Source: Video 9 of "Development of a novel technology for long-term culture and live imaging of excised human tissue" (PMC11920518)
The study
The authors culture unfixed human abdominal skin removed at surgery, infusing medium into the tissue through microneedles inserted from the epidermal surface, and film cells and matrix fibres inside it by confocal microscopy.

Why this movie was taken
It is a high-magnification view of the junction between epidermis and dermis, taken to follow the cell membranes of the basal layer. Single panel. Blue: nuclei (NucBlue live stain). Red: cell membrane (CellMask dye). Green: autofluorescence of the matrix, with elastin fibres bright and collagen fibres dim; these fibres belong to the dermis. No drug or genetic change is described. Imaged with a 100× oil lens and 2× digital zoom, about 0.2 µm per pixel. The clock at upper left (hh:mm) runs from 00:00 to 04:01. The text gives 0.5 frames/s, but the file has only about 327 distinct frames, so the interval between frames shown is uncertain. Scale bar 5 µm.

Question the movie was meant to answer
Do the membranes of basal epidermal cells, and the dermal material next to them, move or change shape over about 4 h, and if so, how?

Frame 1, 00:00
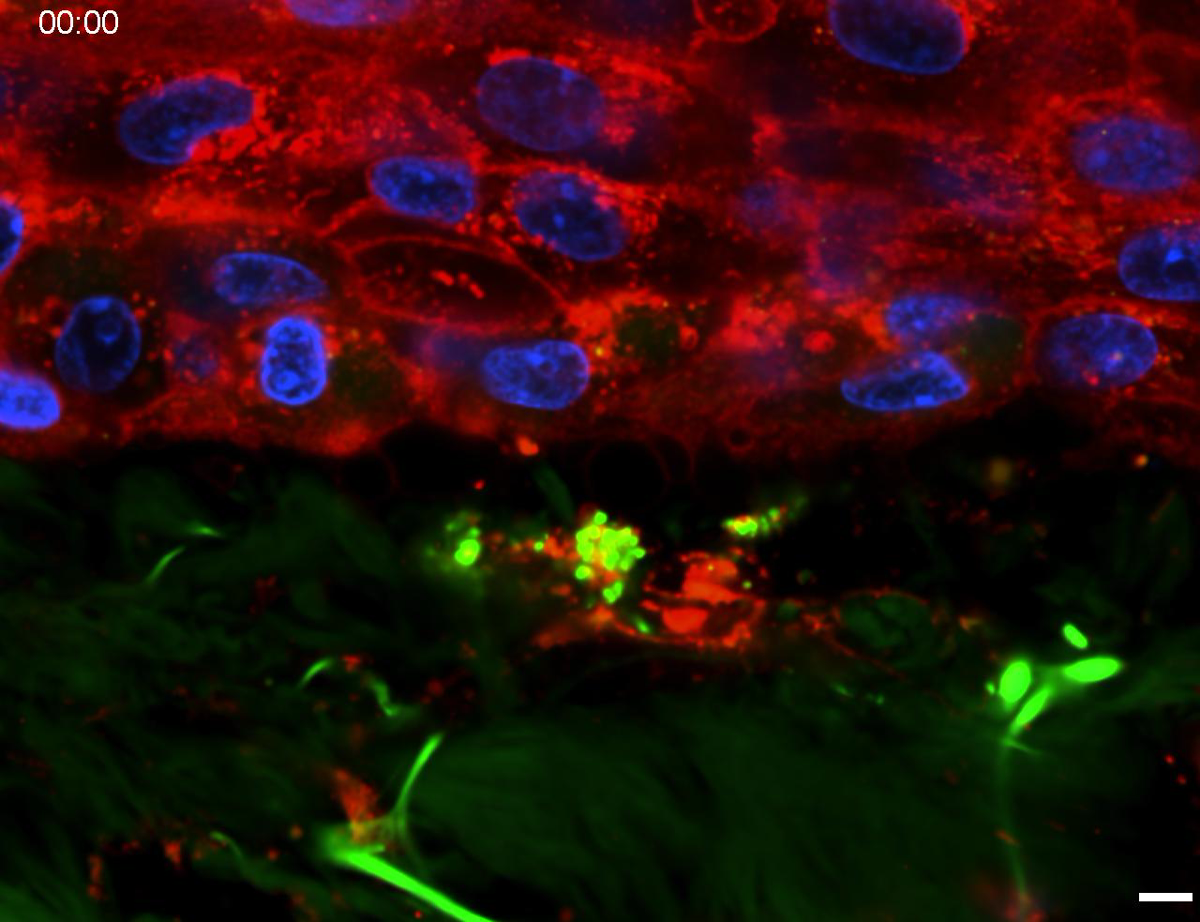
The basal keratinocytes form the floor of the epidermis, where they divide to renew the layers above and normally hold to the basement membrane through hemidesmosomes and integrins. Beneath them, collagen gives the papillary dermis its strength and elastin its recoil, while scattered fibroblasts and immune cells maintain it. The movie asks whether this boundary stays mobile in excised skin that has lost its blood supply and is fed by microneedles.

The keratinocytes still have smooth, mostly oval nuclei with textured chromatin, arguing against widespread nuclear fragmentation. CellMask marks their borders but also many puncta around the nuclei, so they have probably internalised dye by endocytosis, though dye leaking into damaged cells could look similar. Below the basal surface, thin rounded membrane outlines, the clearest about 6–7 µm across, bulge into a dark gap. They resemble blebs, where membrane balloons away from the actin cortex, perhaps because adhesion has weakened here; one frame cannot show whether they are growing.

In the dermis, a cluster of round autofluorescent granules lies among CellMask-positive material. It may be a macrophage loaded with pigment or lipofuscin, since elastin seen end-on would look less granular. Elsewhere, elastin strands cross or border dim collagen bundles.

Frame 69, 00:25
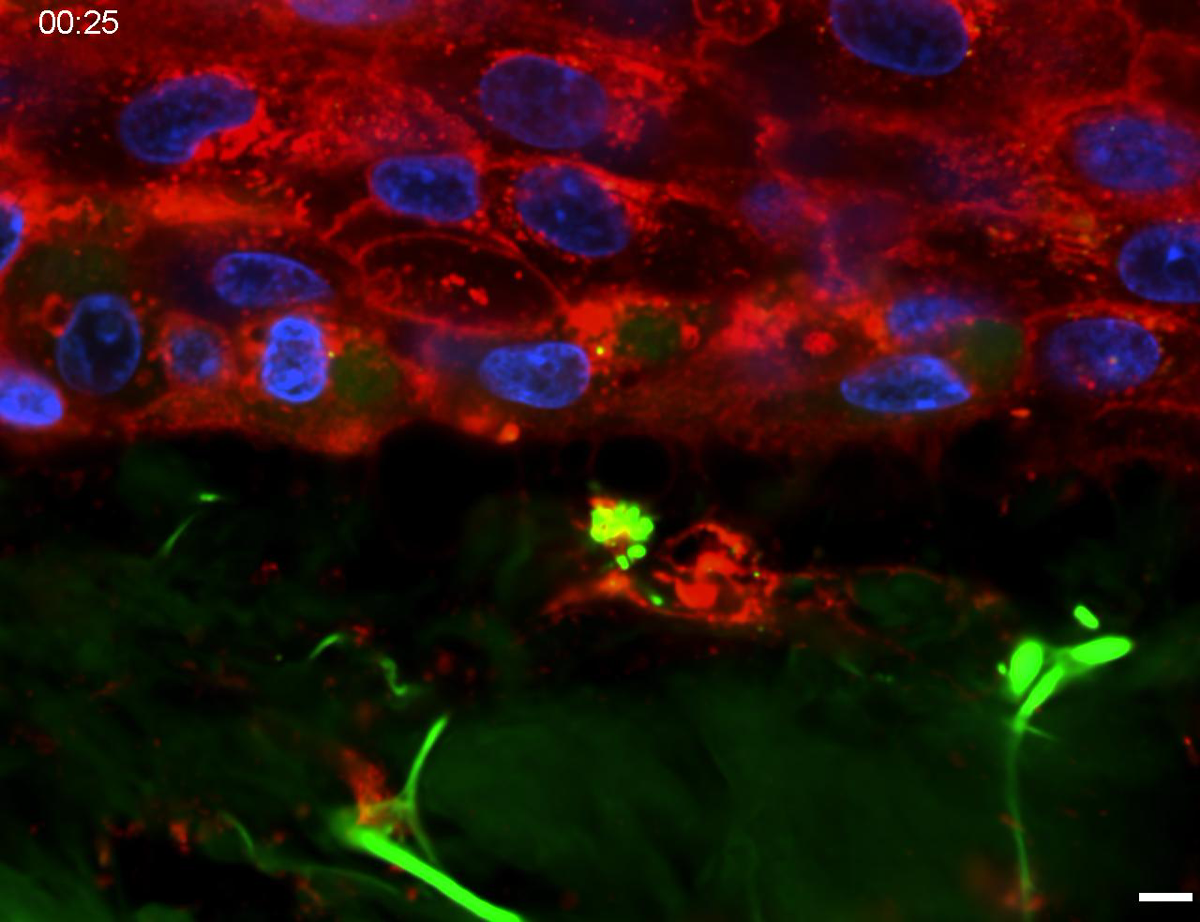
The papillary dermis is shifting as a unit toward the epidermis and slightly sideways, while the basal keratinocytes hold their places. Elastin strands move roughly 2 µm, and the shallow ones up to about 3 µm, whereas basal nuclei barely move. Because the CellMask-positive dermal cell and its granule cluster travel with the fibres, they are probably being carried rather than crawling. The matrix may be swelling with infused medium or relaxing after excision; stage drift alone would have moved the keratinocytes too. The smaller granule groups fade by 20–25 min, most simply because they leave the focal plane, so this need not be degradation or transfer.

The clearest bleb-like outline persists at about 7 µm. Typical dynamic blebs retract within a minute or two as actomyosin rebuilds beneath them, so this one may be a stable, fluid-filled swelling. Nearby, a rounded dark space has widened where collagen haze lay, perhaps another swelling pushing into the gap, although changing focus could also expose it.

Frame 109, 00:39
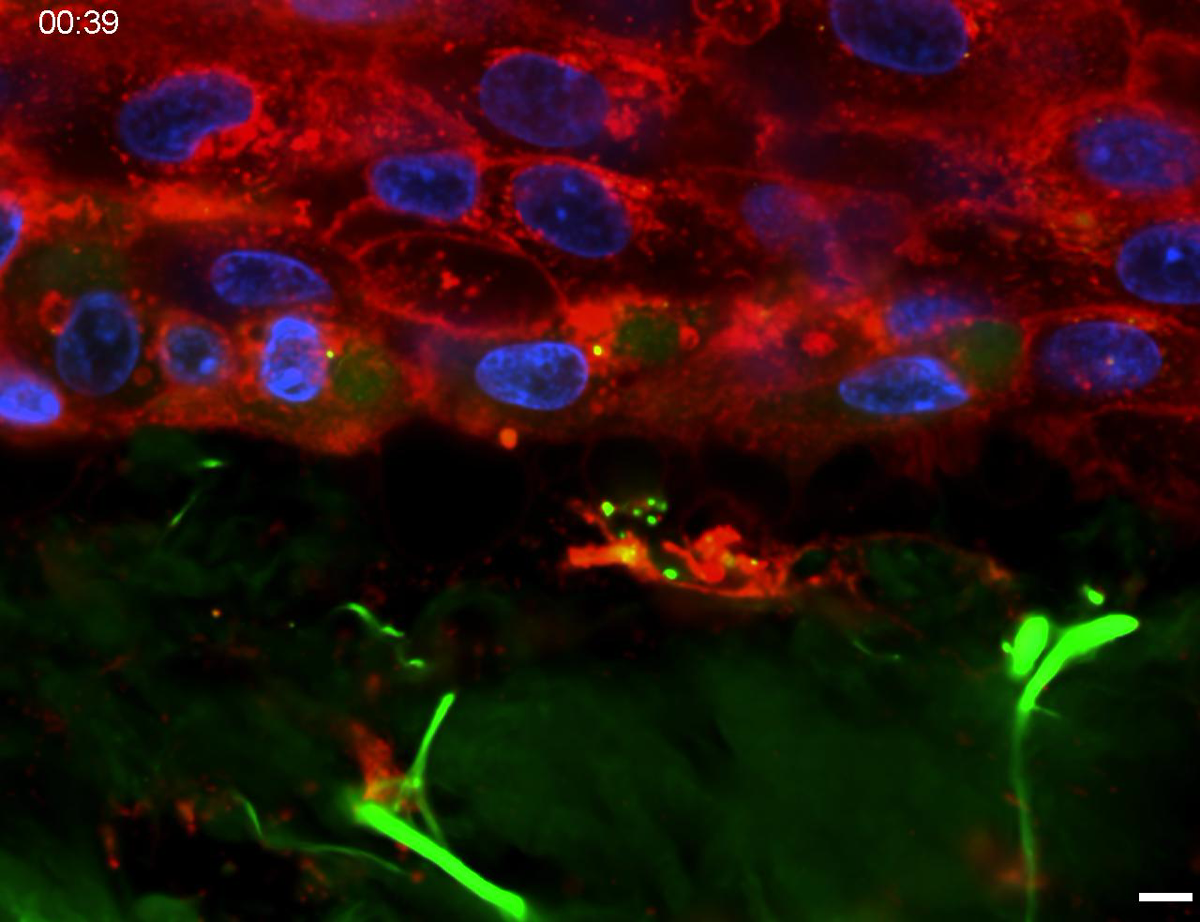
The papillary dermis keeps advancing on a nearly stationary basal layer, but not truly as a unit, as I said earlier: shallow elastin strands rise about 3 µm, deeper ones nearer 1.5–2 µm. That gradient suggests the matrix is stretching, as swelling would produce, although oblique fibres sliding through the optical section would add to it.

The basal keratinocytes also begin to show a mobile lower edge. Farther along the junction, toward the branched elastin strand, slender CellMask-positive fingers about 3 µm long point into the gap at 00:29–00:32 and are replaced by a blunt lobe by 00:37. These resemble short-lived protrusions, since nuclei and borders just above hardly change.

The CellMask-positive dermal cell is now flatter and may be squeezed against the swellings above, or be cut at another level. Its granule cluster thins to a few dots; a clump leaving focus explains this better than degradation.

The 7 µm outline persists, and the dark space beside it stays rounded, about 12 µm across, favouring stable fluid-filled swellings over cycling blebs. The basal nuclei remain intact.

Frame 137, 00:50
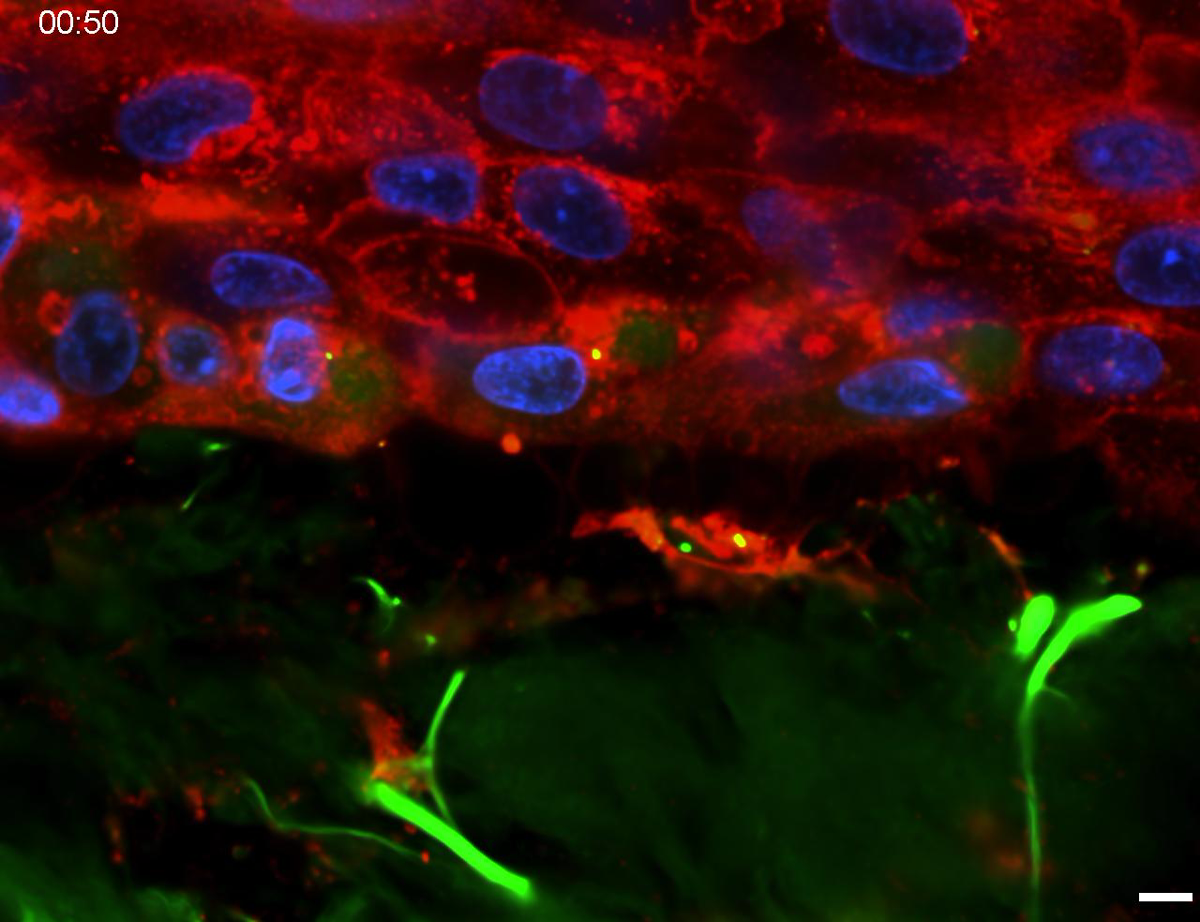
The papillary dermis keeps pressing toward an almost stationary row of basal nuclei. Shallow and deeper elastin strands now advance by similar amounts, about 2–2.5 µm, so the depth gradient I took as stretching does not hold here. The strand closest to the epidermis moves only about 1.4 µm, suggesting the gap itself takes up much of the compression.

Farther along the junction, the basal edge spreads into a pleated CellMask-positive sheet from about 00:41 to 00:45, then breaks into separate fingers by 00:49. Neighbouring borders and elastin keep their shape over the same minutes, so this looks more like ruffling membrane than a simple change of slice.

The granules above the dermal cell blur into haze before vanishing by about 00:47, while another inside the cell brightens from 00:42, which strongly favours movement through focus over degradation. The cell's left arm tapers as it rises with the matrix; active remodelling is possible but not required. A faint band beneath it is probably another cell or process entering focus.

A thin CellMask rim follows parts of the 12 µm dark space, supporting a membrane-bounded swelling. It persists without clear retraction, and basal nuclei stay intact.

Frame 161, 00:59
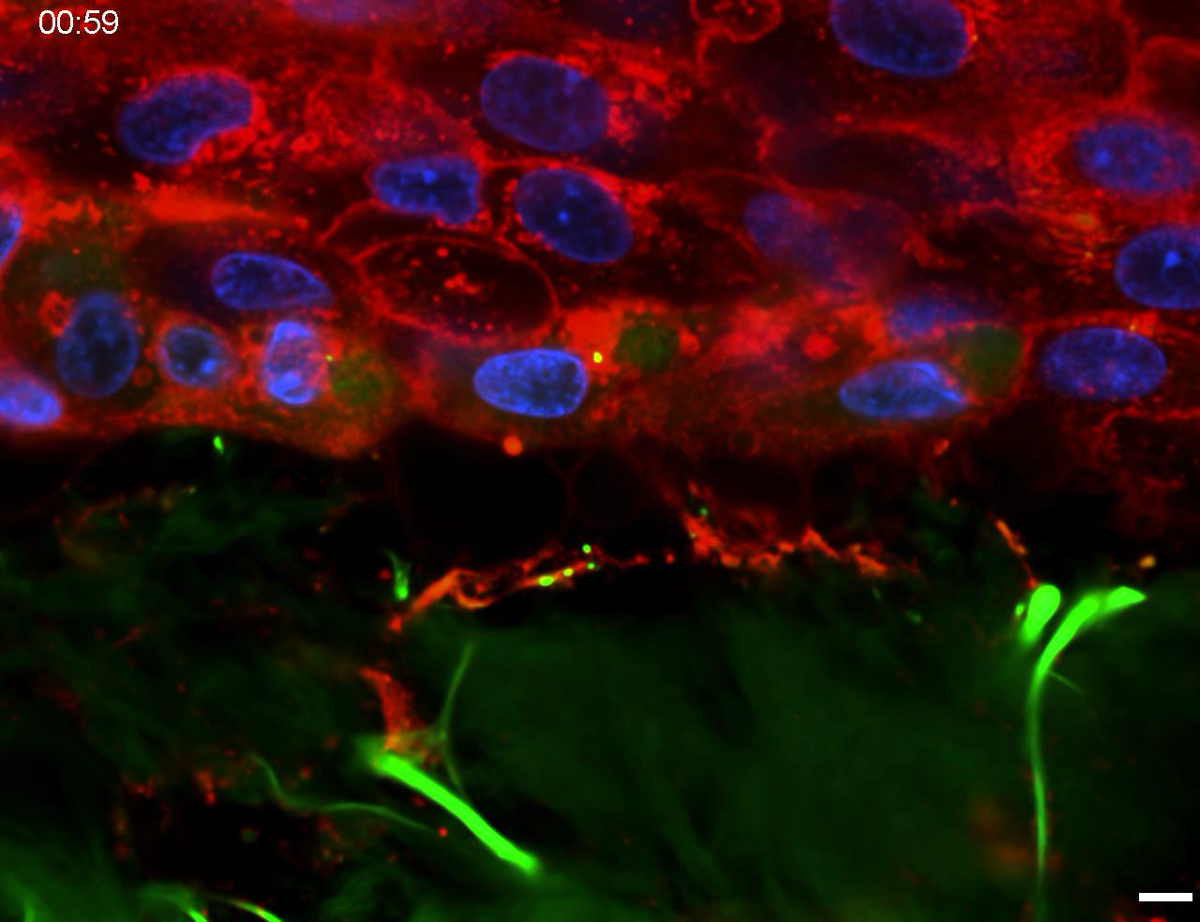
The papillary dermis is still moving toward the basal layer, but unevenly: the thick elastin rod and its thin neighbour advance about 2.5 µm, whereas the branched strand farther along the junction moves only about 1 µm. Local swelling or relaxation could cause this, although tilted fibres sliding through focus would contribute; the thin strand dims as it rises.

The faint band beneath the dermal cell proves to be a slender CellMask-positive process. It sharpens by 00:54, and its autofluorescent granules resolve into a row along it. Meanwhile, the original cell loses its left arm and most of its granules. A beaded strand bridges the two, so they may be one elongated, granule-laden cell, probably a macrophage, seen in successive slices. This makes my 00:39 idea that the cell was being squeezed flat less likely, although active extension is not excluded.

The rounded swellings persist without clear retraction, and basal nuclei hardly move. The basal edge nearer the branched strand stays restless: a tapered process at 00:51 has become two shorter fingers by 00:59, so only part of the keratinocyte underside is quiet.

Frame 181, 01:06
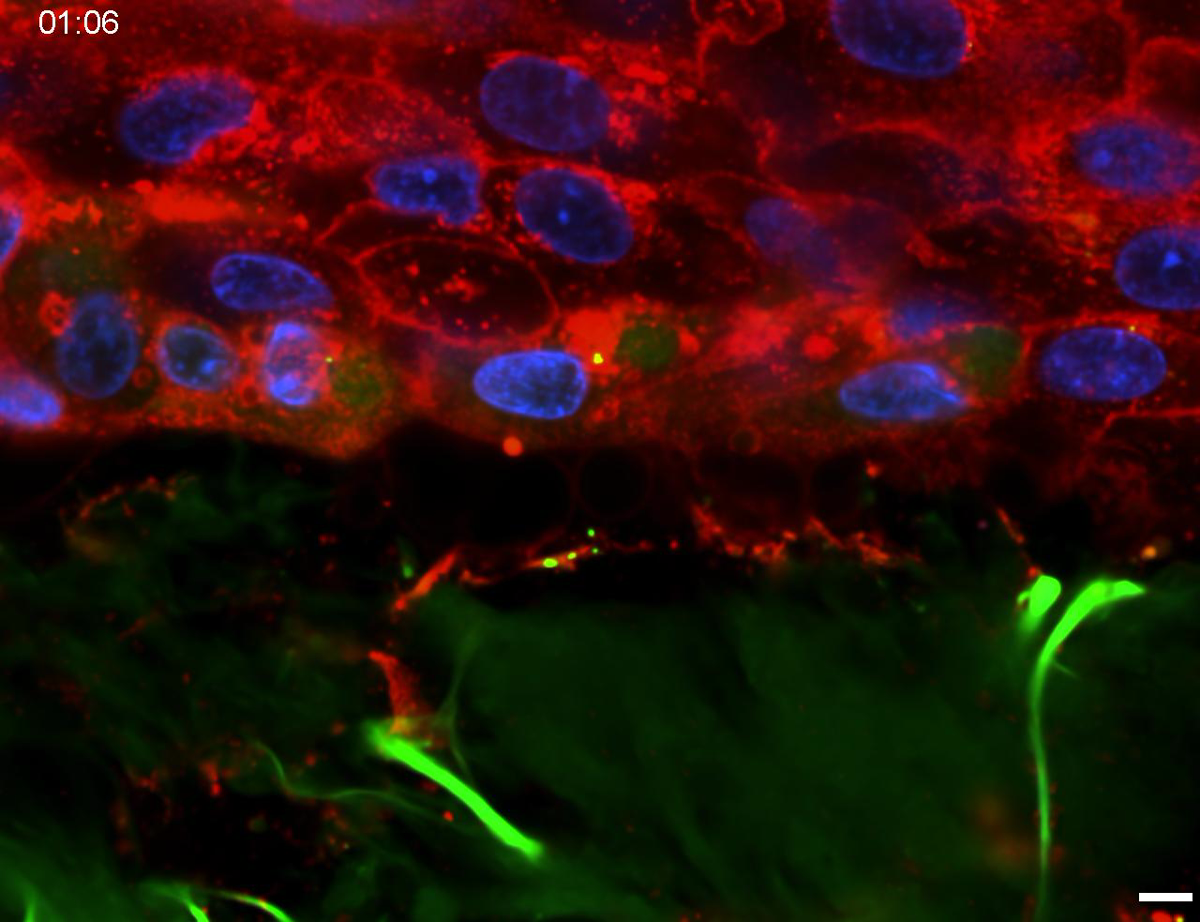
The papillary dermis keeps rising toward a nearly stationary basal layer, still unevenly. The granule-laden process and the upper end of the thick elastin rod advance roughly 1.5–2 µm, against about 0.5–1 µm for the branched strand farther along the junction. Because this difference has persisted since 00:50, local swelling or relaxation, or a tilt of the matrix through focus, fits better than a uniform push.

The granules keep their spacing and order as they rise, so the cell is probably being carried rather than crawling or moving them internally. Its curved arm breaks up and thins while fine elastin beside it dims, which points to loss of focus more than active retraction.

The 6–7 µm outline stays beneath the same keratinocyte while the dermis approaches, suggesting that it belongs to the epidermal side, as a bleb would. Further faint rounded outlines become visible alongside it, perhaps newly in focus. Basal nuclei and upper borders remain stable, but toward the branched strand the fingers have widened into a finely ridged sheet that reaches down into the gap. The gap therefore closes from both sides there.

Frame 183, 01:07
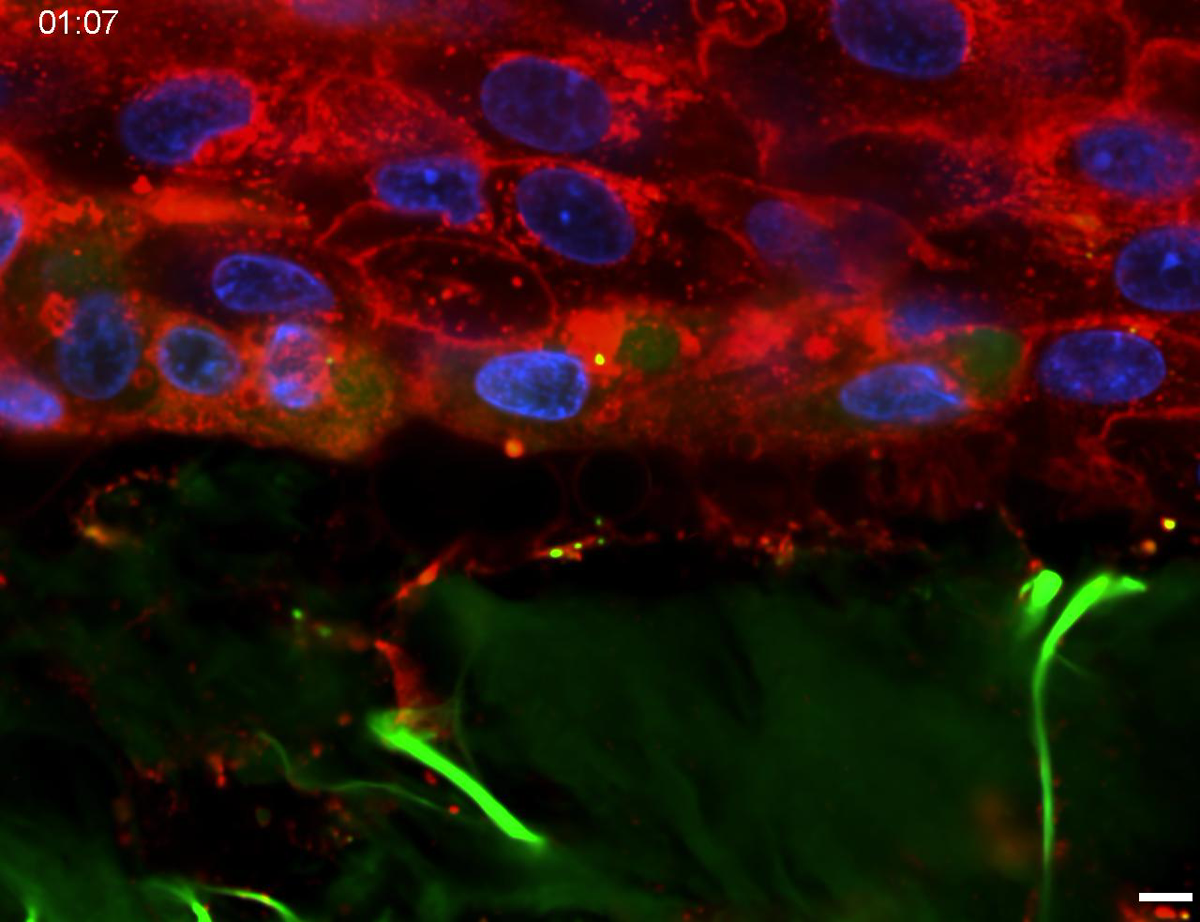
The tissue shifts abruptly here, and most of the change is probably displacement relative to the optical section rather than cell activity. In about a minute the thick elastin rod and the granule-laden process rise roughly 0.8–1 µm, several times their recent pace, while the branched strand moves about half as far and basal nuclei barely move sideways. Puncta and borders inside the keratinocytes also change pattern at the same time, so the epidermis has probably slipped slightly in depth too. Tilted fibres would then appear to jump, so this step should not be read as faster swelling.

Two autofluorescent granules sharpen beside the CellMask-positive process at the rod's upper end, where only haze lay before. They were probably already there, in a granule-bearing cell extending out of plane. The membrane fragments farther along the junction dim, as leaving focus would explain.

The large dark swelling now shows a broader rounded profile, about 15 µm across or slightly more, and its 6–7 µm neighbour has a clearer rim. Growth is possible, but a section nearer their widest point would look the same.

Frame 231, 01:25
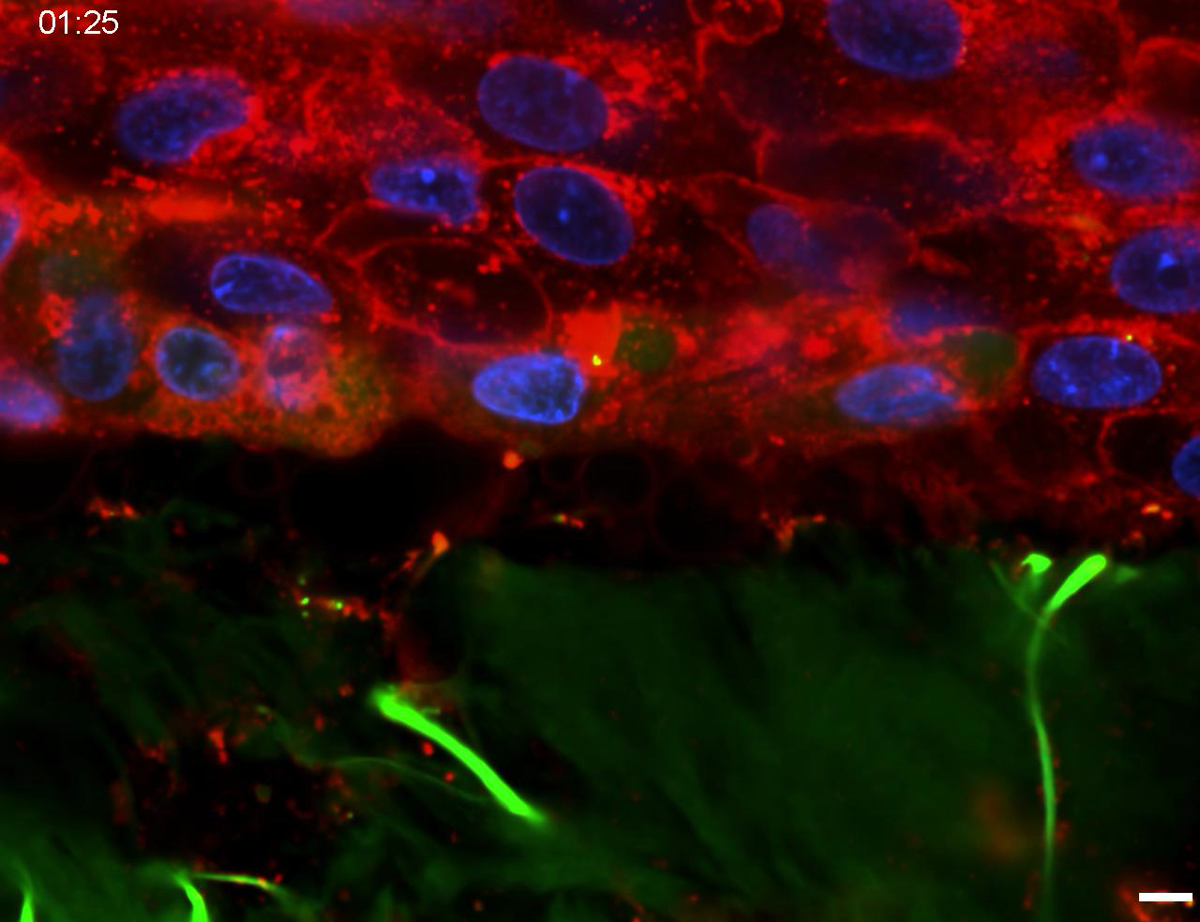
The undersides of the basal keratinocytes are actively ruffling. Toward the branched elastin strand a pleated CellMask-positive sheet fills the gap, and its ridges shift within one to two minutes; by 01:17–01:19 fingers about 3 µm long project from its lower edge. Many ridges travel from the tip toward the cell body at more than 0.3 µm/min, about three times as often as the other way. The elastin rod creeps at only about 0.13 µm/min, so the ridges are not simply carried by the dermis. This resembles retrograde flow, which in lamellipodia comes from actin assembling at the edge and being pulled rearward (PMC12517506); here actin is not labelled.

The dermis itself returns to a slow creep: the rod advances roughly 2–2.5 µm and the branched strand about 2 µm in 18 minutes, which supports reading the jump at 01:07 as displacement. The branched tip dims as oblique elastin would on leaving focus. The granule-bearing cell appears as successive slices, its granules sharpening in turn.

An outline about 5 µm wide appears beneath the basal cells from about 01:16 and persists, either a new bleb or one entering focus. Farther along, a nucleus enters view within a low CellMask border, probably a basal keratinocyte.

